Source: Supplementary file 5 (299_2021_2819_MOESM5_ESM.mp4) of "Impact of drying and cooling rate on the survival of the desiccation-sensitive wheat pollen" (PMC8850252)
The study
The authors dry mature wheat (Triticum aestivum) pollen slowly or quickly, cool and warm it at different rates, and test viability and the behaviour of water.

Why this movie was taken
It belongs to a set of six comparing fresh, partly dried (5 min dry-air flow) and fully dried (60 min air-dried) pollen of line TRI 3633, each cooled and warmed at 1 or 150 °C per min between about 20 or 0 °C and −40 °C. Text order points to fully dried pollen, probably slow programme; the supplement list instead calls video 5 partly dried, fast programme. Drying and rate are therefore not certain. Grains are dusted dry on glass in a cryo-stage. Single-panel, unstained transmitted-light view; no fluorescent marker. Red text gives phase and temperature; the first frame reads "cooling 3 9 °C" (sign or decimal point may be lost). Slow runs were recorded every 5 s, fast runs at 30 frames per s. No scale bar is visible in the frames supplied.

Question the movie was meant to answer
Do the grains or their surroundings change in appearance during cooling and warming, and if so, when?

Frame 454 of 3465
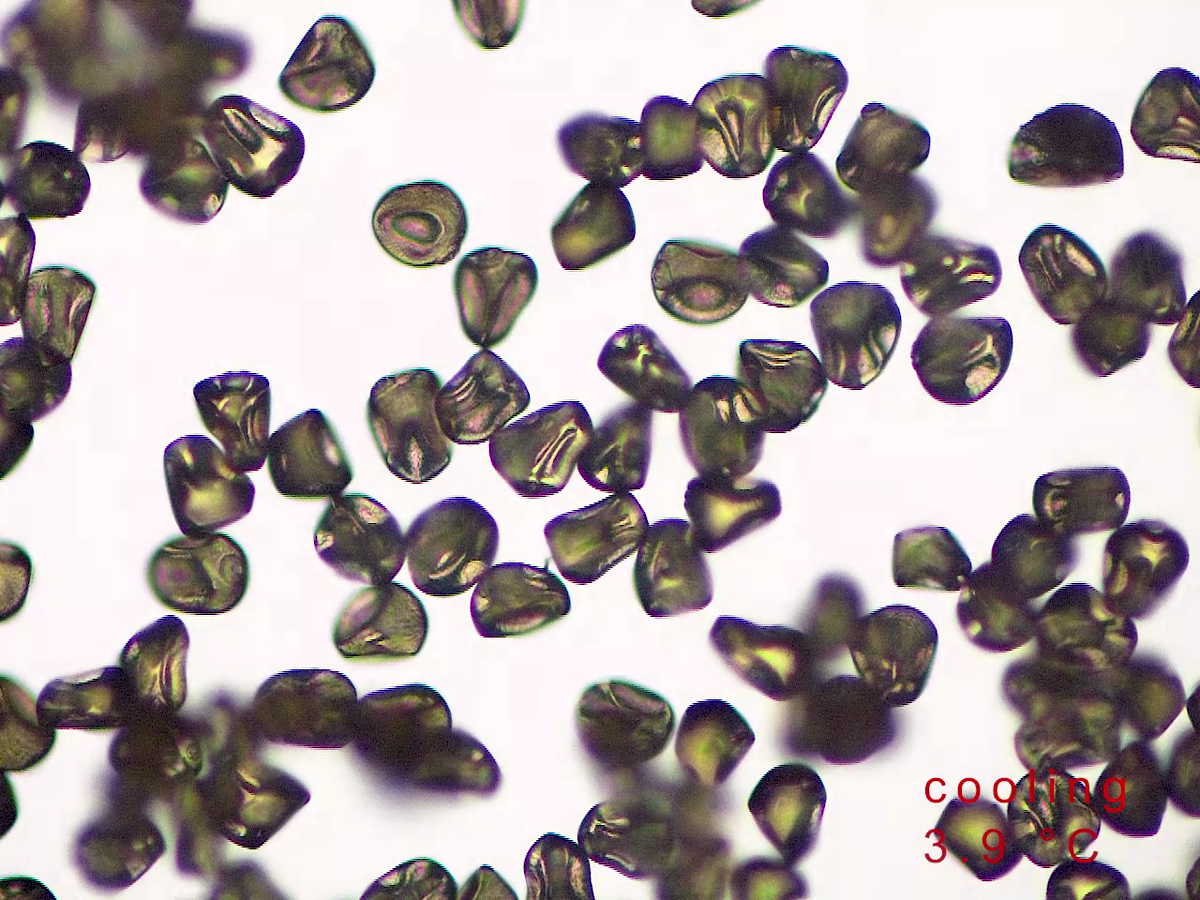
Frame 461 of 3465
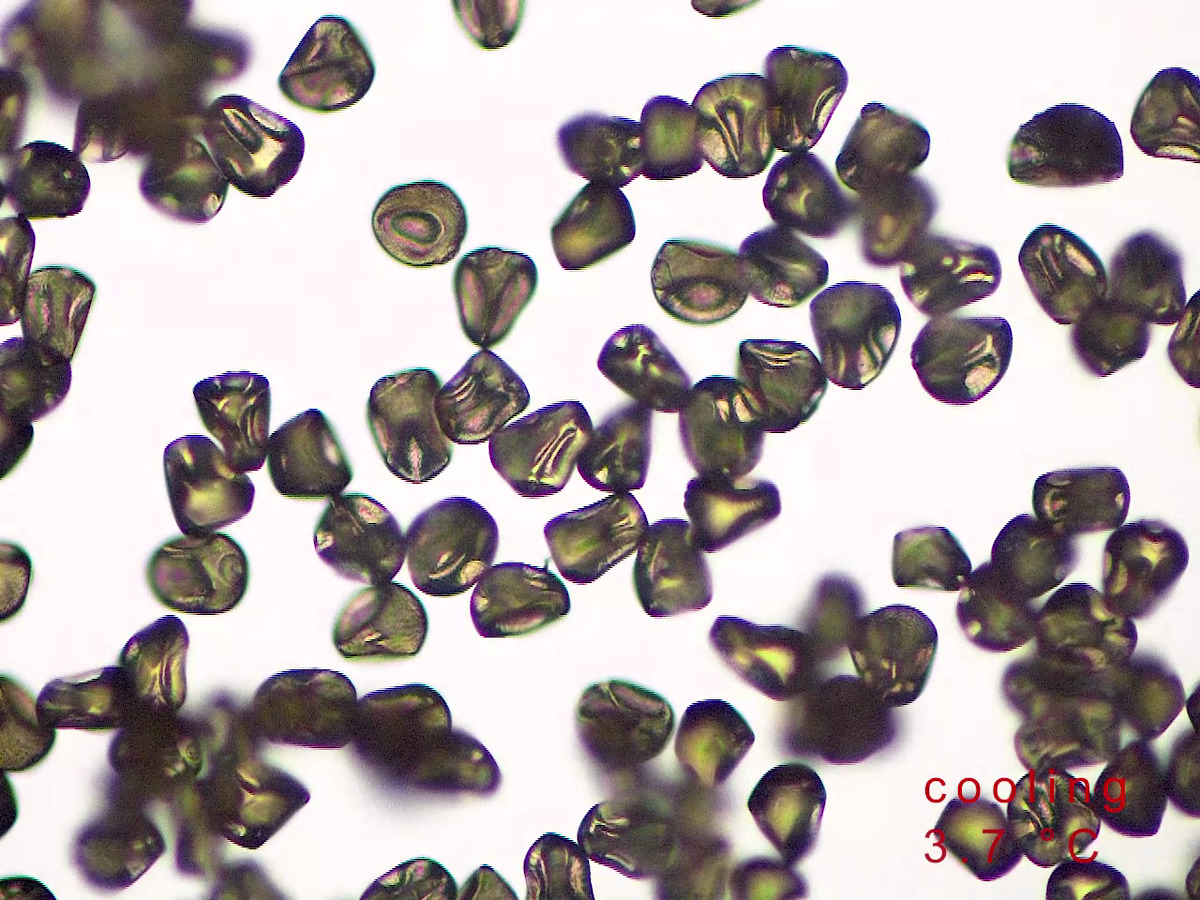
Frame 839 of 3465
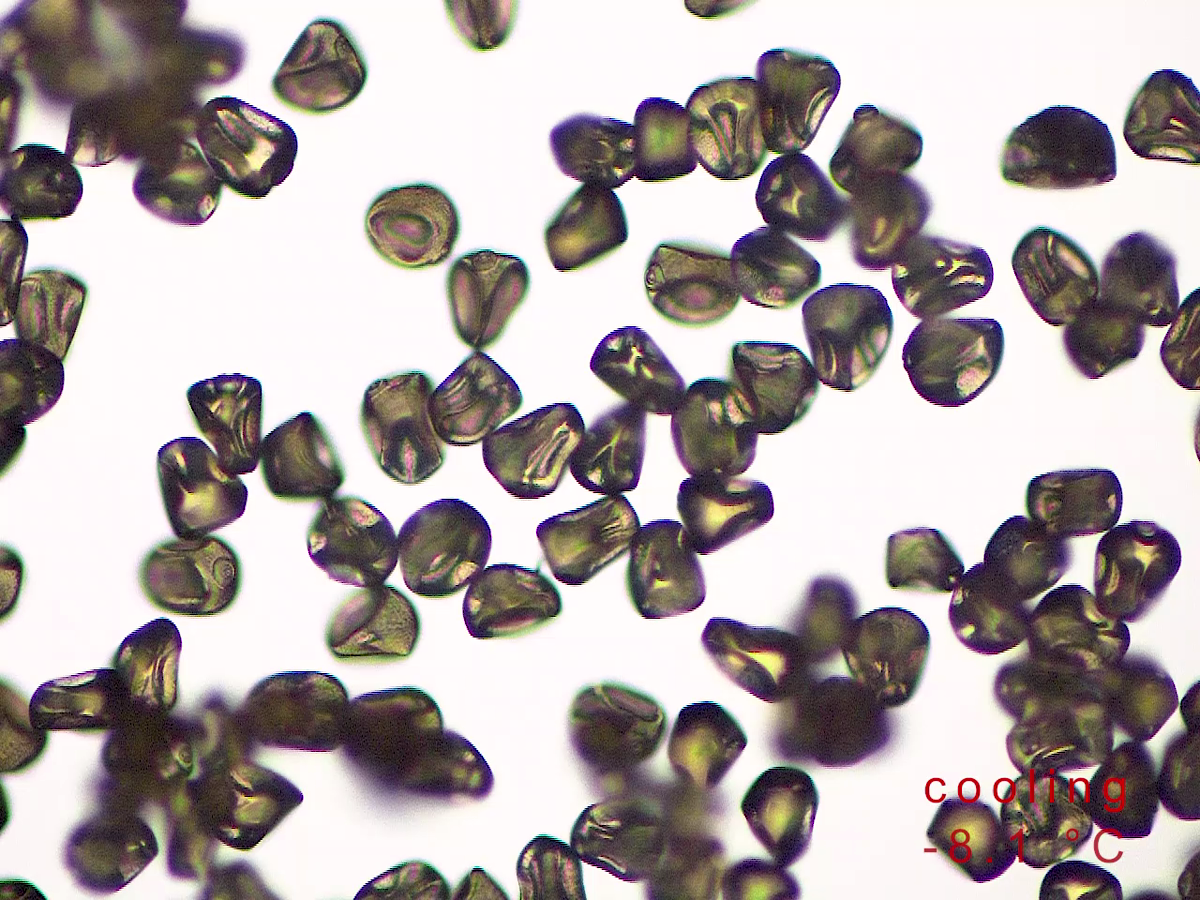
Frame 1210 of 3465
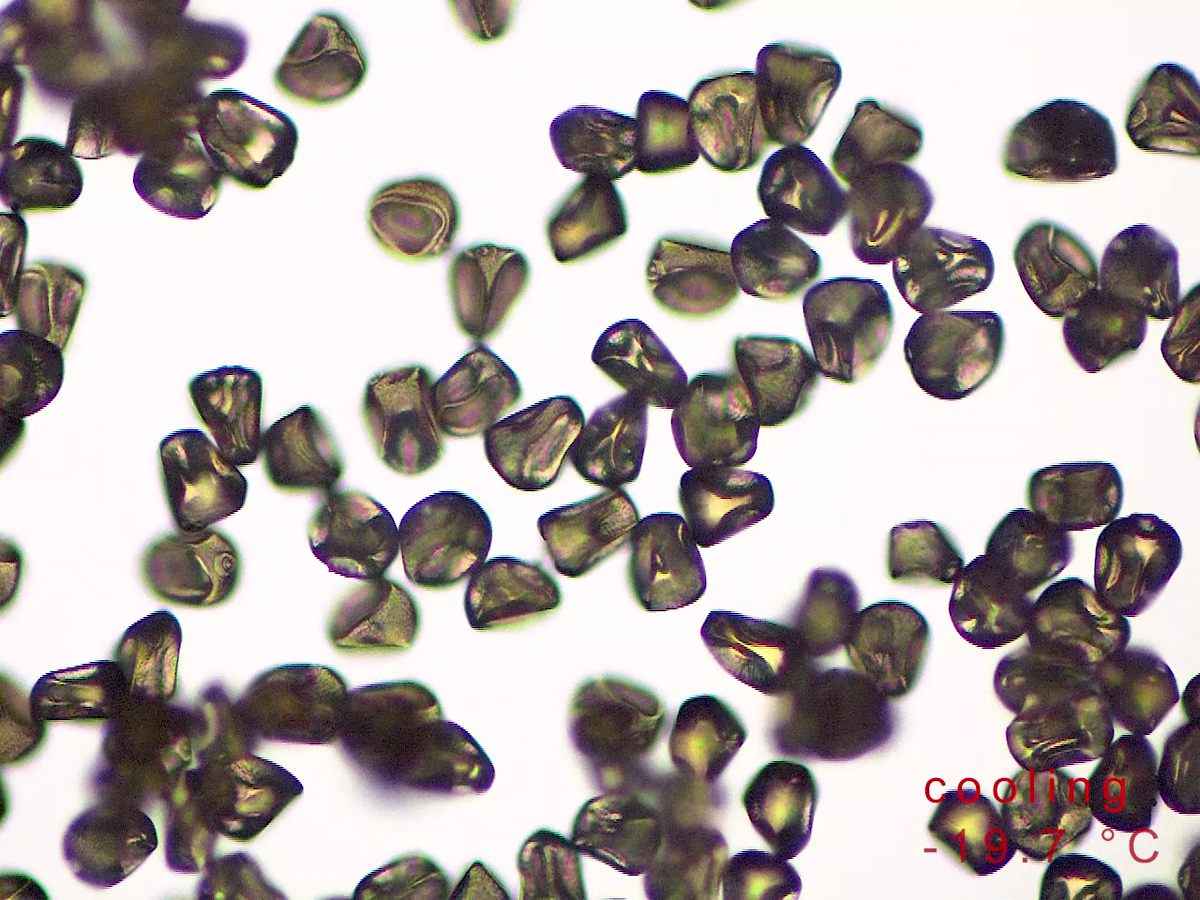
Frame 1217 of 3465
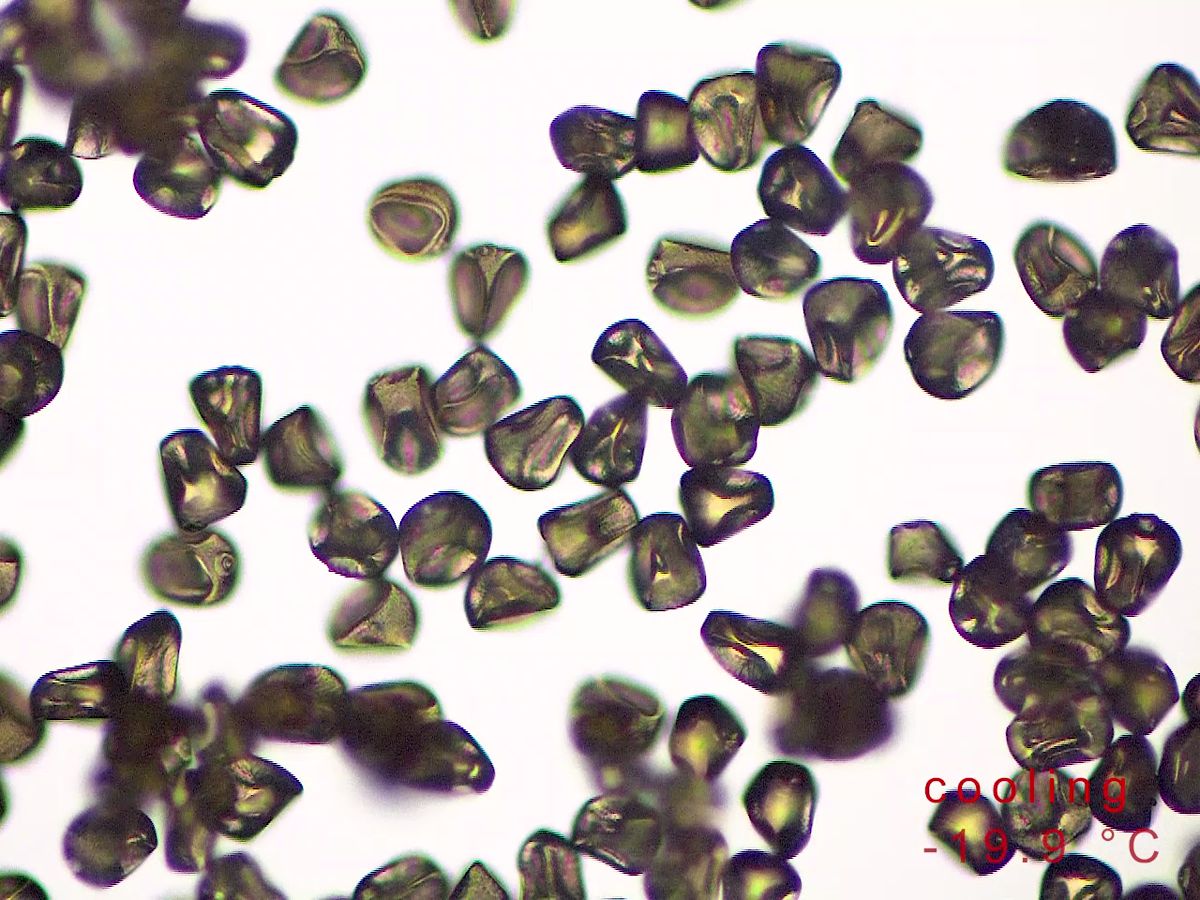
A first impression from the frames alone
Fold patterns change mainly between about 4 and −20 °C, then stay nearly fixed and do not recover on rewarming. Seen: the barrel-shaped grain gains a flared, waisted look, the round grain loses its sharp lower fold, and the half-moon grain gets a flatter, more angular outline, mostly between frames 454 and 1210. The next roughly 20 °C of cooling (1210–1861) changes them much less, and at 19.5 °C they still resemble the −20 °C state. Inference: focus drift from stage contraction might be expected to continue in the second half of cooling and to reverse at the end. Residual drying would slow as vapour pressure falls and the cytoplasm stiffens, so it fits the timing. The grains may therefore still have been losing water during the run. Focus is not excluded, because the field was refocused around 2183–2190 and drift need not be linear.

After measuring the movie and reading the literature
Dried pollen folds shift mostly with focus drift
Dried wheat pollen grains seem to change their folds as they cool; in all 17 grains measured a sudden refocus undid the later part of the change, so focus drift is the likely main cause, although the first part, from about 4 to −18 °C, could not be tested directly.

One gap comes first. The change the first reader stressed, from about 4 to −20 °C, is never seen again at the starting focus, so drying in that stretch cannot be excluded directly. What follows settles the later part and makes focus the likelier cause of the earlier one.

The title card identifies naturally dried pollen, cooled and warmed at 1 °C per min. The grains are crumpled from the start. Their fold patterns do look different after cooling, and the change is faster early: median similarity to frame 541, over 17 grains, falls to 0.77 by frame 1213 and 0.61 by 1843. But it does not stop at −20 °C, and sharpness falls along with it, also faster early. Timing alone therefore cannot separate drying from focus.

The movie contains its own partial focus test. Between frames 2179 and 2191, 0.3 °C apart, the picture jumps. All 17 grains return to their look at cooling frames 1243-1483, with similarity 0.984-0.997. Refolding of every grain in 0.3 °C is not credible. At that step 141 of 206 image tiles sharpen and 32 blur, as expected when a focal plane shifts in a deep sample. Cooling after frame 1195 had done the opposite in 135-140 of the 141 and in 20-30 of the 32.

In the disputed early window the same opposite behaviour is present but weaker: 103 of 141 and 20 of 32 up to frame 1003 (rho −0.39), then rho −0.62 to frame 1195. The refocus step itself resembles the earliest change only slightly (r 0.20). That leaves room for some drying. Apparent area of six wetter grains in movie 2 fell 1.5-11% on the stage. I infer little loss here, because these grains held under 0.06 mg water per mg dry weight.

'Does not recover' is half right. Final warming moves the pattern back from frame 1303's look to 1201's, but never to the 4 °C look; nor does sharpness return.

Other movies help modestly. In movie 6, three of three patches stay at 0.99 or above from about 2 to −36 °C, against a direct temperature effect. In movie 2, three crumpled grains change look and by eye regain it while frozen, but measured return is clear in only two of three and a further tracking attempt failed.

The paper says fully dried pollen did not change, while its Fig. 4c prints both looks without comment. Air-dried pollen also showed no freezing peak. What caused the focus drift is untested. A focus stack at 4 and −20 °C and an uncooled control would decide the rest.

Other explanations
1. Residual water loss between about 4 and −20 °C. Probability 0.15 as main cause of the early change; a minor share is more likely than that. For: faster early change, no return to the 4 °C look, weak early focus signature (rho −0.39), and apparent area of 6 wetter grains in movie 2 falling 1.5-11% between 3 and −27 °C (not focus-corrected), so stage drying is plausible. Against: stated water content under 0.06 mg per mg dry weight; no clear excess change between 16 and 4 °C, though that part may be shorter in real time; nothing similar after −20 °C or on warming above 0 °C. Movie 6 is too brief to test it.

2. Thermal contraction or a glass transition near −20 °C. Probability 0.03. Against: no change over about 2 to −36 °C in movie 6, 3 of 3 patches; no freezing peak in 60-min air-dried pollen by DSC, only a tiny kink near −34 °C on warming, in another wheat line.

3. Grains rolling or tilting. Probability 0.02. Against: 17 of 17 grains step back together.

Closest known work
PMC8850252 (source, opened by passages and figures): same movie; prints both looks in Fig. 4c; reports no structural change. Left over: that the printed difference largely follows focus. PMC11174463 (opened by passages; potato and hop pollen): pollen below 0.21 g water per g dry weight shows no significant frozen water; same class of result for dry pollen, but other species and no fold tracking. PMC12873509 (Apiales, drying-related folding; search opening only): folding linked to drying, not cooling. Searches in checks gave nothing closer; no biological result is left as new.

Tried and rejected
Area as a shrinkage measure: moves with sharpness and fringe colour. Whole-field dark fraction: grains enter the view. Frame 265 comparisons: title text over grains. One script crashed. Movie 6 after frame 1737: tracking lost at the dark or spliced stretch. Blur matching: inconclusive. Intensity tracking in movie 2: unreliable (frame 361 vs 1801 only −0.19 to 0.31). One warming match, grain L9 (0.495), is unreliable, as are L15 and L31 (0.861).

